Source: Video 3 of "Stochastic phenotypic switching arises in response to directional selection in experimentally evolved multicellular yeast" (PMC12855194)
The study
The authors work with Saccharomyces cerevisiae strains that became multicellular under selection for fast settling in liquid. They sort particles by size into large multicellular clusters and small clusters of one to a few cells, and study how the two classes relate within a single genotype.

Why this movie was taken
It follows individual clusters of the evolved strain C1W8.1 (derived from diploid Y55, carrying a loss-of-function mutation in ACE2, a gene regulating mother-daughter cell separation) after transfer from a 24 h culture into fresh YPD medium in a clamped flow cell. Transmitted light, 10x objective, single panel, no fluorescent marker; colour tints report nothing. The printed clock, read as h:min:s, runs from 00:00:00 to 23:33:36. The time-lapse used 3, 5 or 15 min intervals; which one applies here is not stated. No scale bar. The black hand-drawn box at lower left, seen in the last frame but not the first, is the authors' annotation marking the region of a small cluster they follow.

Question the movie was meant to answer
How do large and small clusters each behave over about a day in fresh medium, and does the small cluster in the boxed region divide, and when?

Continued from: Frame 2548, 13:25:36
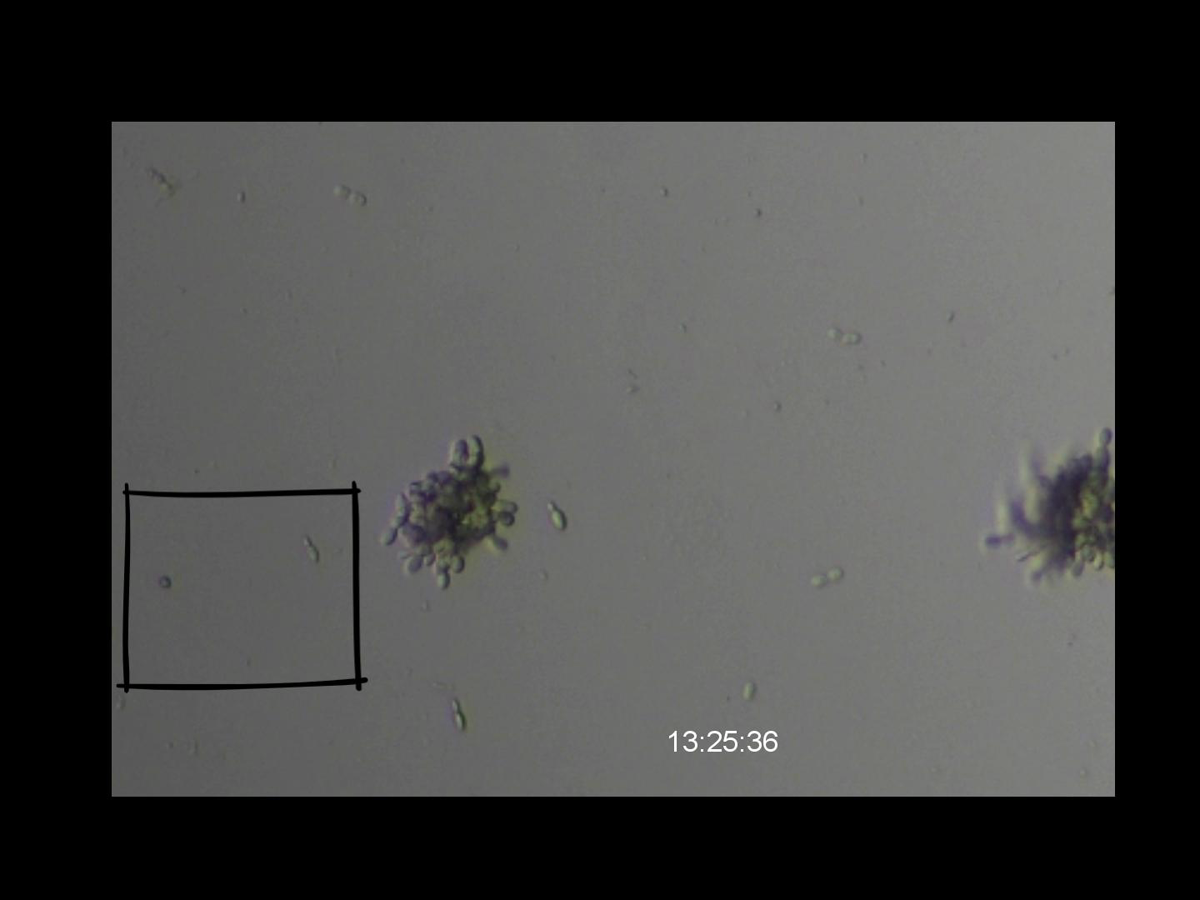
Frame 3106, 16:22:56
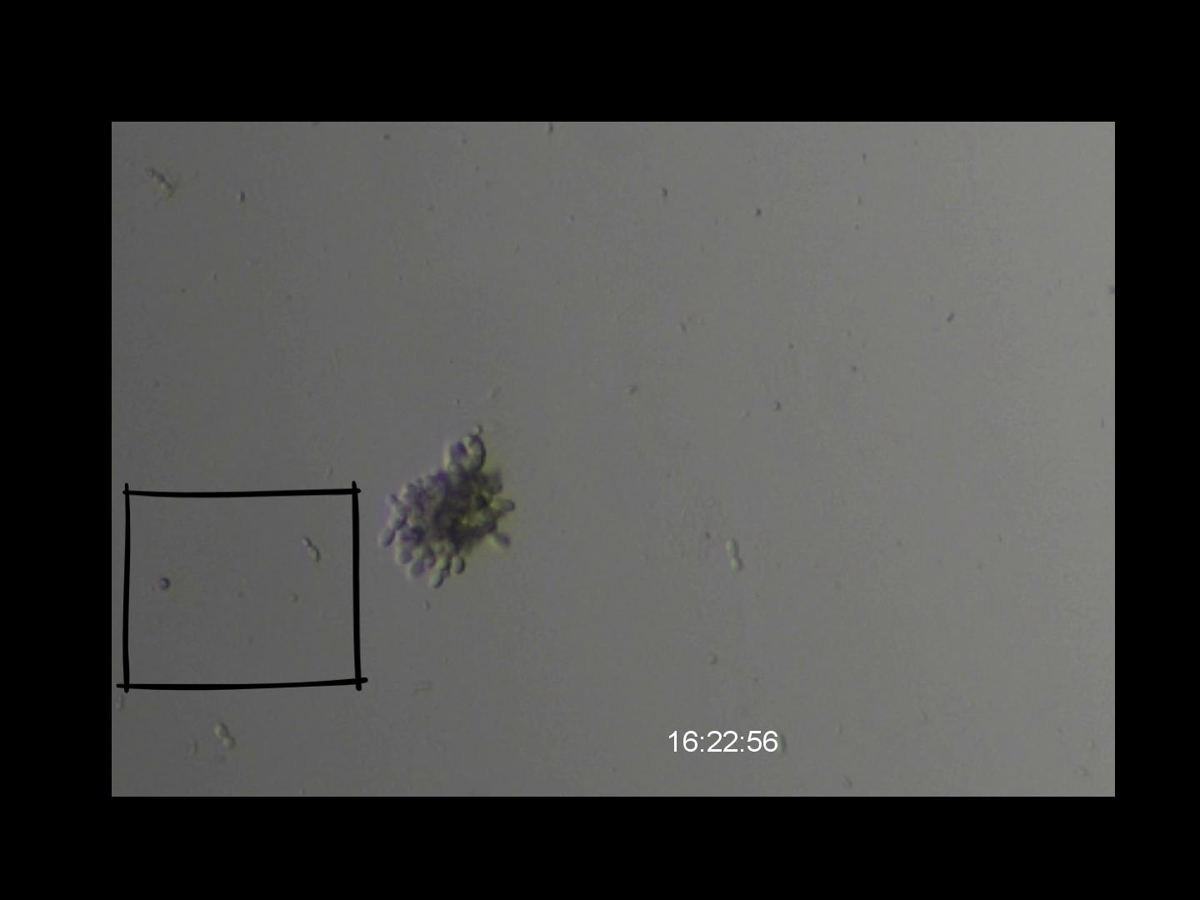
The resident cluster has nearly stopped expanding. Its outline grows by about 4% up to 14:10 and then holds within about 1% until 16:22, time for at least one division cycle in rich medium. Together with the modest gains before 13:15, this favours a real slowdown, probably from nutrient depletion or crowding, although cells added out of focus would be missed. Its two upper fingers keep their curl; the small cell touching their tip at 16:22 was absent minutes earlier, so it is more likely a passing cell than a bud. No large branch breaks away, so slow growth may be adding too little strain to break junctions.

The visitor is gone by 13:28, and afterward only single cells and small, often unequal pairs pass through. The two-part cell beside the resident turns and stays two-part until about 15:39, lies against the cluster's edge by 15:50 and is gone by 16:00. Its smaller part never clearly enlarges, so active budding is unlikely even in this free cell, which fits a shared nutrient limit.

In the box, visitors come and go, while the pair and the round cell stay shrunken, with no new bud. With neighbours slowing too, this stretch adds little about viability; their earlier shrinkage is the stronger evidence.

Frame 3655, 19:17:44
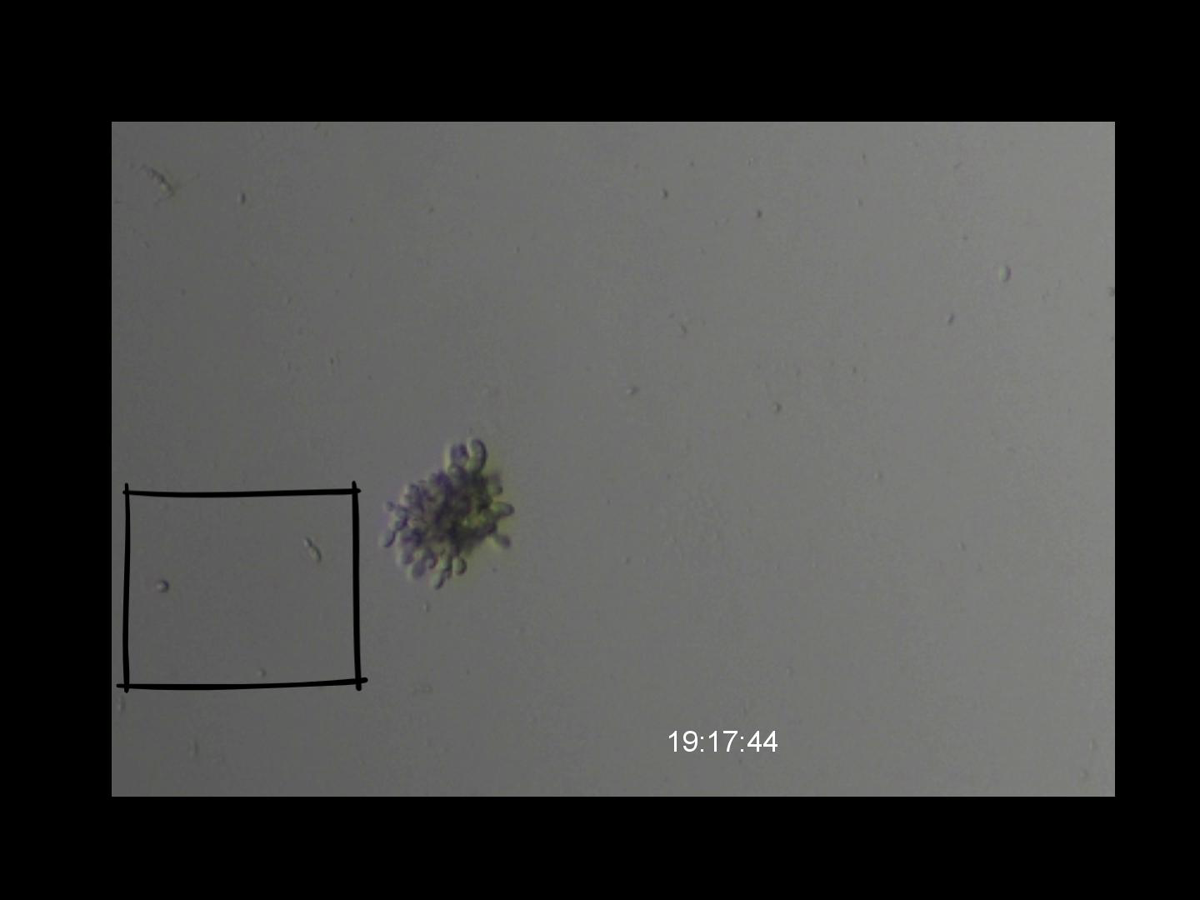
The resident cluster has now effectively stopped proliferating. From 16:53 to 19:17, time for one to two division cycles in rich medium, its outline stays within about 2%, every resolvable arm keeps its cells and the curled top fingers keep their shape. Earlier gains could have been hidden by tilting, but here the cluster hardly moves, so the halt at its edge is more convincing, although buds deep in the core could still be missed.

Probably the cells have exhausted their glucose: in other work, falling TORC1 and PKA activity then holds yeast in G1, and low oxygen in a clamped chamber would limit respiration of ethanol. With no growth adding strain, no branch breaks off.

Few cells drift past, and none visibly stays. The boxed pair and round cell remain small, dark and undivided. Arrest beside them means that their failure to bud says nothing new here, but they do not recover their size or brightness either. The resident's cells show no such shrinkage, so arrest of healthy cells looks different from what happened in the box.

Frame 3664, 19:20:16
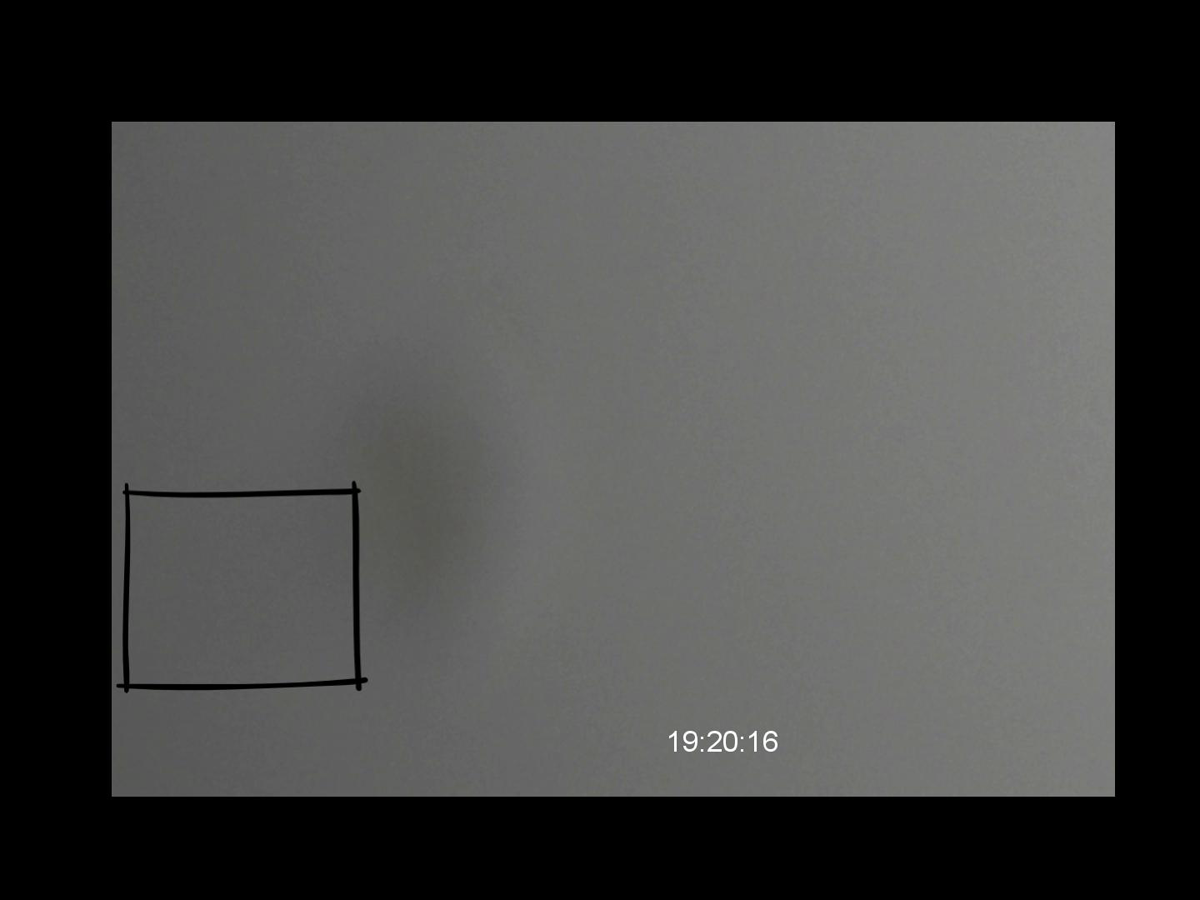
The yeast very probably did nothing new here: the microscope lost focus, so this interval carries no information about growth, breakage or death. The resident cluster, the boxed chain and single cell, and every loose cell lose their outlines in the same step, which no biological process would do to separate bodies at once. Lysis would leave walls behind, and dispersal of a cluster held by uncut septa would scatter visible pieces.

A broad shadow remains close to the resident's site, so that dense mass of cells is most likely still there. The boxed cells are probably too thin to cast a visible shadow, so their disappearance says nothing about whether they detached.

If focus returns, the resident's stable arms from before this step are the comparison to use. Newly distinct cells could then be ones revealed at another focal height, and a sudden shift could come from disturbance of the chamber, rather than from renewed budding.

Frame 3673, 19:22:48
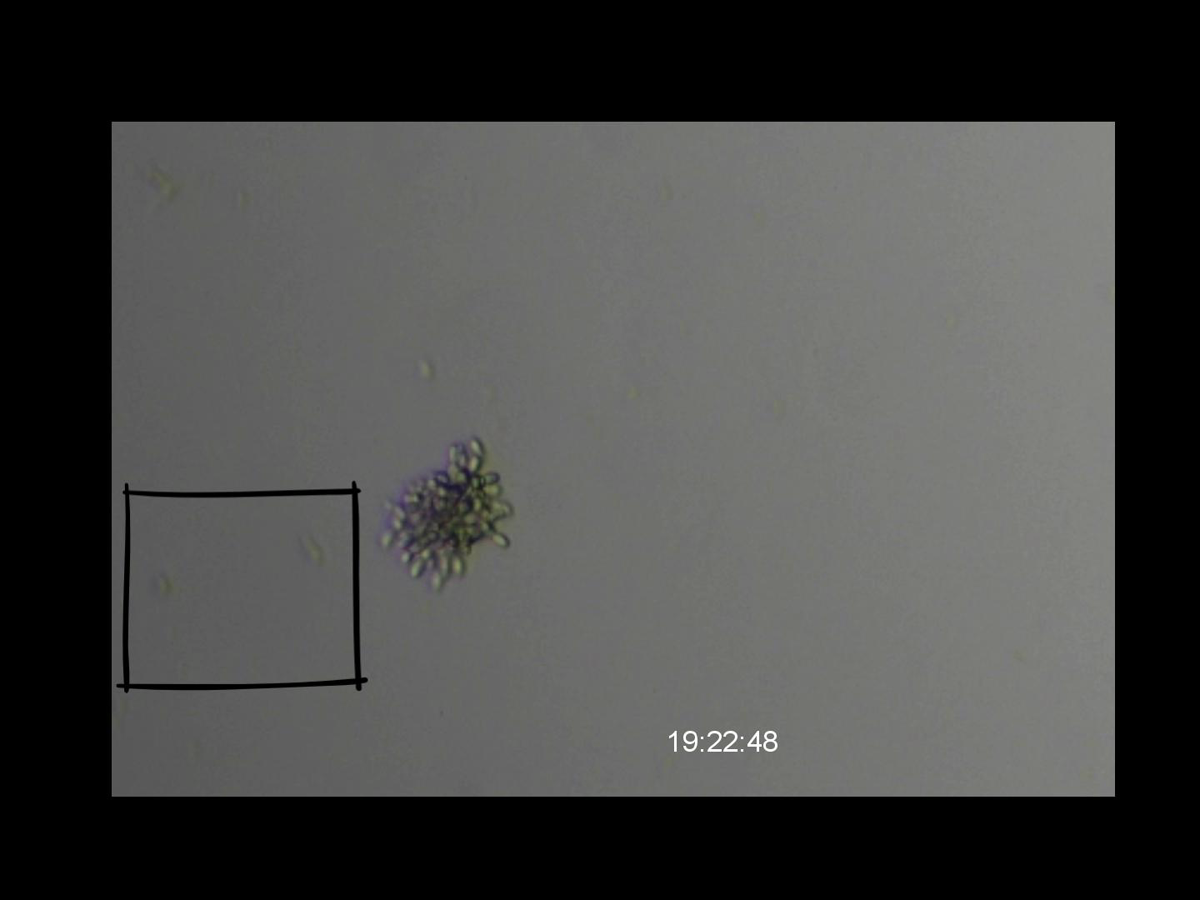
The resident cluster has come through intact. As focus returns, it reappears at its site as one dense body, with two fingers still projecting at the top and elongated cells around its margin. This confirms that the blackout was optical: neither lysis nor dispersal could have been undone in one step, and the uncut septa left by loss of Ace2 still hold the family tree together. Many rim and core cells now stand out separately, but a few minutes is far too short for budding, so the new focal height has probably revealed existing cells.

Both boxed objects are also back, so they had not detached. They and the loose cells look softer than the cluster, probably because they lie at a different height. The slightly uneven outline of the small body farther from the cluster is therefore not evidence of a bud, and the elongated chain shows no clear added cell. Growth arrest remains the best reading, and any later cell count should start from this new focus.

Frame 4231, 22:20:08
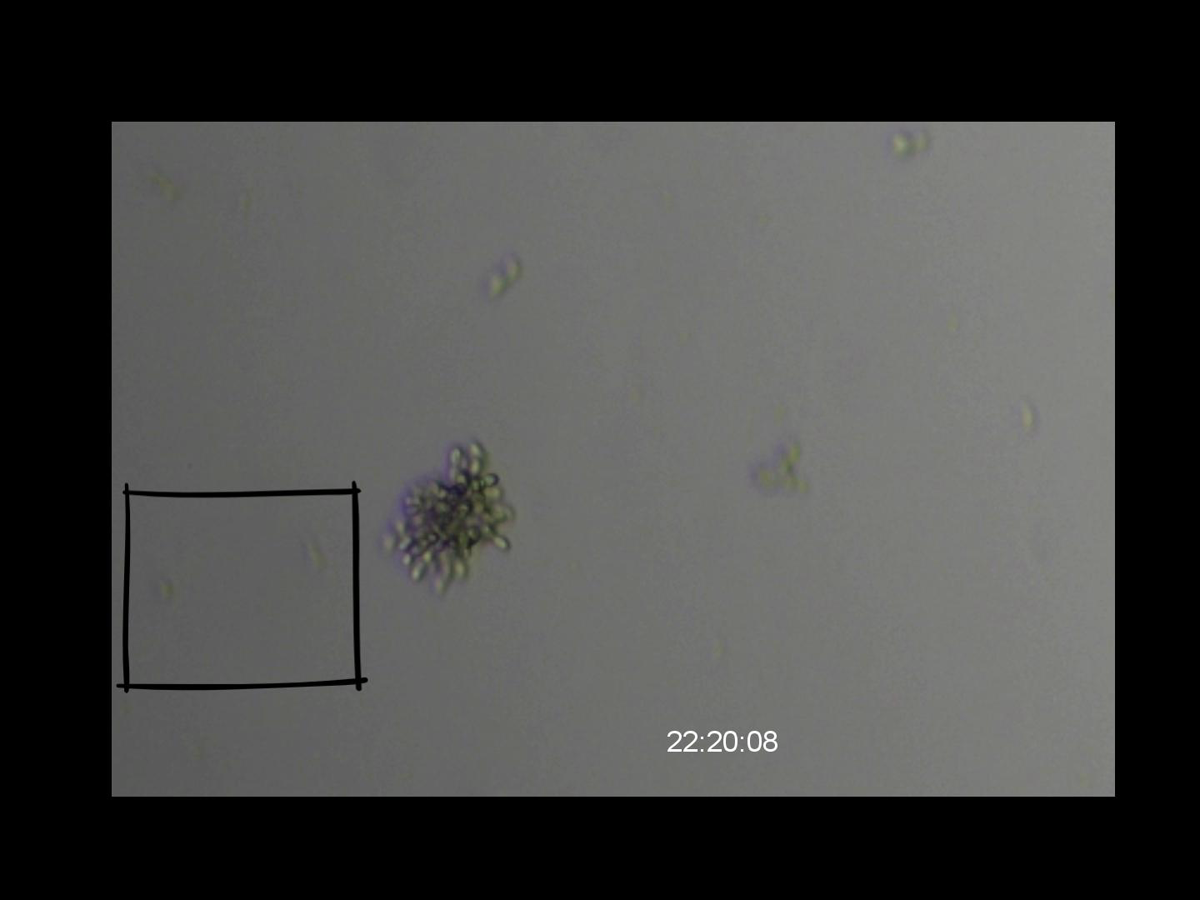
The resident cluster remains in growth arrest, and the evidence is now stronger. Over three hours, enough for about two division cycles in rich medium, its outline stays within about 2%, and its two upper fingers and the capped arms around its margin keep the same cells at nearly the same focal height. Only its left flank looks slightly rearranged between 21:49 and 22:20, a change small enough to be tilt. Exhausted medium probably holds most cells unbudded, while the uncut septa left by Ace2 loss need no growth to keep the cluster together.

Transport has not stopped. A pair present by 21:21 at the far edge stays about an hour, so it has lodged there for now, and by 22:20 another pair and an open group of about four or five cells appear. The group arises within minutes where no cell lay before, so it most likely washed in; the resident shows no matching lost branch.

The boxed pair and round cell stay in place with no new bud. They are too soft at this focal height to show whether they are still shrunken, so this stretch does not add to the earlier evidence that they died.

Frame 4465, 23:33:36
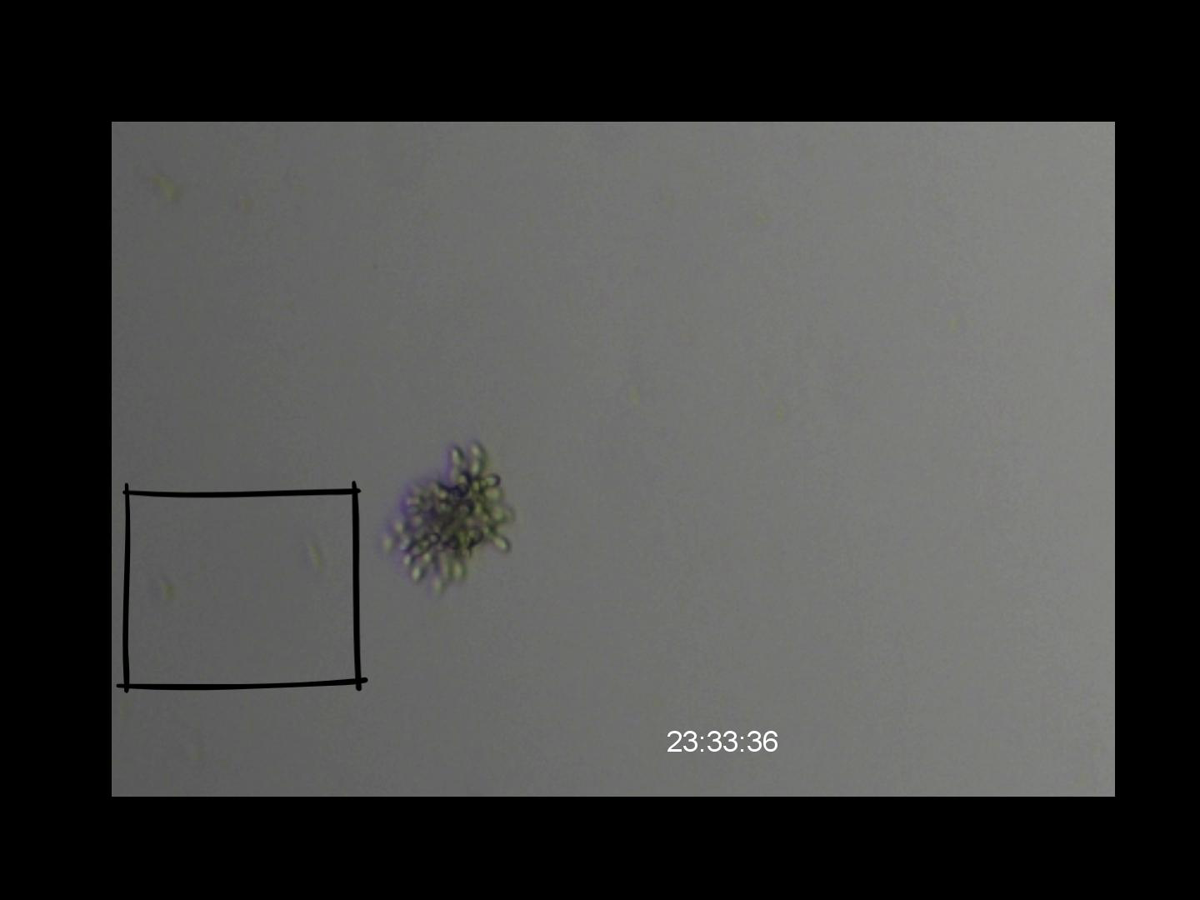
The resident cluster ends the day in growth arrest, still intact. Over these last seventy minutes its two upper fingers and capped side arms keep the same cells, consistent with a nutrient-limited halt in cells still joined by uncut septa.

Transport fades too. The open group and far-edge pair are gone by about 22:35, so that pair had lodged only temporarily. A few small visitors pass until about 22:55, then the field stays nearly empty; fewer suspended cells or weaker flow could explain this.

The boxed mother with her small daughter and the round cell remain attached, with no division since the first two hours. Their history is the informative part: the small cluster broke up and probably budded at first like its neighbours, then stopped while those kept proliferating, and both remnants later shrank and darkened. That favours early arrest followed by death, rather than a long lag, although only a viability dye could prove it. The other small chain did branch, so small size alone probably does not block growth. The fragment's prior history or condition may matter more.

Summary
C1W8.1 grows as branching family trees: without Ace2 function, daughters complete division but the septum joining them to their mothers is probably not digested. After transfer to fresh YPD, the larger clusters add small cells at their branch tips by about 1.5 h, and the nearer one doubles its outline by 3:00 and grows about ninefold by 8:48. At 3:00 the upper cluster fragments: it moves off and leaves a roughly four-cell arm behind, which branches to about ten cells by 6:00.

The boxed small cluster also starts by dividing. Its end pair breaks away by 0:23 and later leaves one round cell; the rest loses another cell by 1:00, and the remaining cell grows a small retained bud from about 1:13 to 1:50. No further budding follows. The mother and daughter then shrink between 8:00 and 9:00, and the round cell shrinks and darkens at 11:01.

Flow carries clusters in and out. A visiting large cluster rests against the resident from about 9:02 to 13:18, then parts from it as a whole. The resident slows between about 9 and 13 h and hardly expands after about 14:10, probably because nutrients run out or crowding limits it. The blackout at 19:20 is loss of focus.

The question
Large clusters divide for many hours, and at least one sheds a multicellular fragment (compare 2:57 and 3:00). The boxed small cluster most likely divides only during the first two hours and then stops: compare 1:03, 1:51 and 7:50, where the body lengthens by nearly 40% and then holds. Bodies touching it near 5:57, 9:14, 10:13 and 11:46 all leave. Its arrest precedes the nutrient-limited halt of its neighbours by many hours, so medium exhaustion does not explain it.

Small size is not sufficient for arrest, since the fragment shed at 3:00 keeps growing until it is lost at 9:25. Tilting could imitate part of the boxed bud's growth. Few clusters stay in view, so late gains and fragmentation cannot be traced reliably.

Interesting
1. Both boxed remnants shrink long after they stop dividing: the pair loses over 40% of its outline in about an hour, and the round cell about a quarter within one imaging step. Yeast dying in other cultures shrink by 25-28% as they take up propidium iodide (PMC8689514), so these cells have probably died. Confidence is moderate, since nothing here reports membrane integrity. Propidium iodide during imaging would test this.

2. Small clusters seem to differ in fate: the boxed cluster arrests after about one round of budding, while the fresh fragment of a growing cluster thrives. Origin or cell age may matter more than size. Confidence is moderate for the difference, low for its cause. Lineage tracking, bud-scar counts and viability staining of sorted small clusters would test it.

3. Two large clusters stay in contact for about four hours, then part without visibly exchanging branches, leaving a small two-part cell at the contact site. Their arms may interlock mechanically without cell-cell adhesion, and the small cell may have been freed as they parted. Confidence is moderate that they remain separate family trees, low for interlocking and for the cell's origin. Mixing differently labelled clusters, with EDTA or mannose to block flocculation, would test it.

